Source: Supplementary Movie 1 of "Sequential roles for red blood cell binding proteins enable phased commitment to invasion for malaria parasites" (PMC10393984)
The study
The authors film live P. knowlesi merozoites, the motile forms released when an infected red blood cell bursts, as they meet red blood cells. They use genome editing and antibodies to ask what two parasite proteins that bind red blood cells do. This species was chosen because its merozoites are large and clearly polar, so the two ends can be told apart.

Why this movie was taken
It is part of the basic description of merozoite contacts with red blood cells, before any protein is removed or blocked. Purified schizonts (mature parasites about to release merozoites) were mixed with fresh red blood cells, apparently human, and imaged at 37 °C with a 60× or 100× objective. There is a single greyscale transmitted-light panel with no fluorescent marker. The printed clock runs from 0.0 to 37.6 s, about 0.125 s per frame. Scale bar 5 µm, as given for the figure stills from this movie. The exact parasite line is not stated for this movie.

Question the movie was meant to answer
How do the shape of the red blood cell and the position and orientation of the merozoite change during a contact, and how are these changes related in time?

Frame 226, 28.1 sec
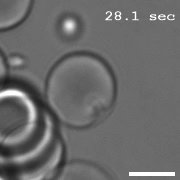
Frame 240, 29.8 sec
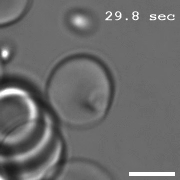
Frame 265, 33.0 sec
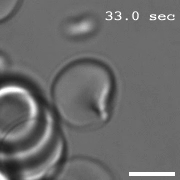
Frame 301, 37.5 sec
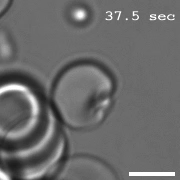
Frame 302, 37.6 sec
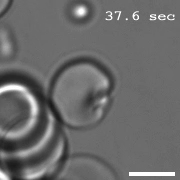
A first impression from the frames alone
The second deformation starts abruptly after the quiet phase and resembles a parasite pulling from the surface. The host is nearly round until about 28.1 s. By 29.0 s there is a dark spot inside the margin and a blurred margin, and by 29.8-31.1 s a translucent oval sits beside a dark streak. An oval beside a dark line, with a fading lower margin, was also the appearance at about 5.1-5.4 s, when the merozoite lay over the surface. No bright body is seen outside the cell. Possible causes are a newly internalised parasite that still moves or twists, delayed membrane closure, an unusually early host shape change, or a failed entry with the parasite back on the unseen face. Renewed traction after apparent entry would be the most unexpected of these. The movie does not separate them.

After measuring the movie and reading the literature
Red cell folds soon after parasite entry
In one filmed red cell, a crease forms suddenly at the entry site about half a second to a second after the last bright end of a knowlesi malaria parasite fades from view; similar creases in two other movies of the paper suggest an early, local start of the known shape change after entry, but what causes it was not tested.

The tests that would settle the cause are missing: no movie opened marks sealing, tells inside from outside, or blocks motility after entry. The claim here is therefore about shape and timing.

In movie 1 (one cell) the merozoite's bright end shrinks at the margin until about 27.6 s. The cell is still round at 28.1 s. A dark smear appears at 28.4 s, a compact spot by 28.6 s, then an oval beside a dark streak and a straight crease with a knob. Quadrant contrast, flat at SD 10-11 for eight seconds, is 14.5 at 29.0 s and 25.9 at 33.1 s, and the measure also finds the first deformation. Frames and background are stable. Against this, the upper rim darkens slowly from about 16 s onward, the circle fit fails at onset, and the cell tilts. Part of the change is optical.

A similar crease appears in 2 of 3 other movies where it could be judged. In movie 4 a bright end-on body is replaced within about 2 s by a crease, which goes on to bulges; whether entry was complete there is not certain. In movie 9 the labelled parasite lies within the host outline, and a crease is clear beside it from about 125 s, some 15 s after the bright end faded. Movie 3 shows no early crease; its edge becomes irregular about a minute after entry. Movie 10 has a second merozoite attached.

Does the parasite drive it? In movie 9 its apical spot faces the host centre until 121.5 s and points elsewhere at 134-135 s, so it does reorient. But the spot dims in between, and entry-side contrast rises from 120.4 s, no later than the turn. The order is suggested in one event, not shown. Passive buckling after rhoptry discharge or membrane loss explains the data as well or better. A parasite on the unseen face is unlikely but not excluded, and delayed sealing is untested.

In the text, Fig. 1 and supplements searched, movie 1 is used only to 11.5 s and the timeline ends at internalisation. The nearest paper opened, PMC3515438, describes rotation inside the cell and echinocytosis 30-70 s after entry in P. yoelii and P. falciparum; PMC8206130 reports twisting at completed entry and immediate rounding in P. falciparum. What remains is a local crease with a short delay in one P. knowlesi event: a small extension of a known stage. Dvorak's 1975 P. knowlesi film was not available and may contain it.

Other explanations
(1) Passive host buckling or early echinocytosis after rhoptry discharge or membrane-area loss, parasite carried along: about 45%. For: creases go on to bulges in movie 4; falciparum cells begin rounding immediately after entry (PMC8206130); contrast rises no later than the turn in movie 9. Against: only the suggestive order in one labelled event. 
(2) Failed entry, parasite on the unseen face: about 10%. For: movie 1 is unlabelled, single-plane and not followed to ring stage; projection cannot exclude it in movie 9 either. Against: gradual loss of the bright end over about 10 s, no merozoite seen leaving. 
(3) Delayed closure of the entry pore, perhaps by parasite twisting: about 15%, can coexist with the main reading. For: timing at the end of entry in movie 1. Against: about 15 s delay in movie 9; no marker. 
(4) Tilt, drift or the neighbouring stack alone: about 7%. For: slow rim darkening before onset, rim asymmetry, stack touching the cell. Against: crease at the entry site away from the stack; similar creases in movies 4 and 9 without that stack. 
(5) Editing or focus artefact: under 2%.

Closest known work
PMC3515438 (opened, passages read): nearest. P. yoelii and P. falciparum; rapid rotation of the internalised merozoite and echinocytosis beginning 30-70 s after internalisation. Same: moving internal parasite with host deformation. Differs: later onset, spikes rather than a local crease. 
PMC8206130 (opened, read in part): P. falciparum; twisting on completion of internalisation, host rounding immediately after invasion. Nearest in timing; no local crease in the passages read. 
PMC4344246 (opened, passages): P. falciparum, 31-38 s from internalisation to echinocytosis; stages first described in P. knowlesi. 
PMC7644091 (opened, passages): suggests twisting shut of the pore, ejection after apparent entry. 
PMC6033891 (opened, passages): P. knowlesi; no match in the text returned. 
PMC7723409: abstract only. Dvorak 1975 and Pavlou 2018 not opened; Dvorak may already show this in P. knowlesi. Left as new: a local crease in P. knowlesi with short delay in one event.

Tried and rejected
Circle-fit deviation: radius collapses at onset, fit jumps at 11 s. Green-blob inertia angle: too isotropic; apex-minus-centroid vector used, but unreliable when the spot dims at 122-133 s. Movie 9 rim deviation: noisy, no clear onset. Early crease in movie 3: none; a shallow dent at the entry site to about 58 s smooths out, the edge becomes irregular at about 114-124 s and bulges or spikes follow from about 131-149 s. Calcium buffering by Fluo-4 as the reason: dropped, one cell and no unloaded match. Movie 10 as a clean repeat: rejected, second merozoite. Literature search found no direct P. knowlesi description.

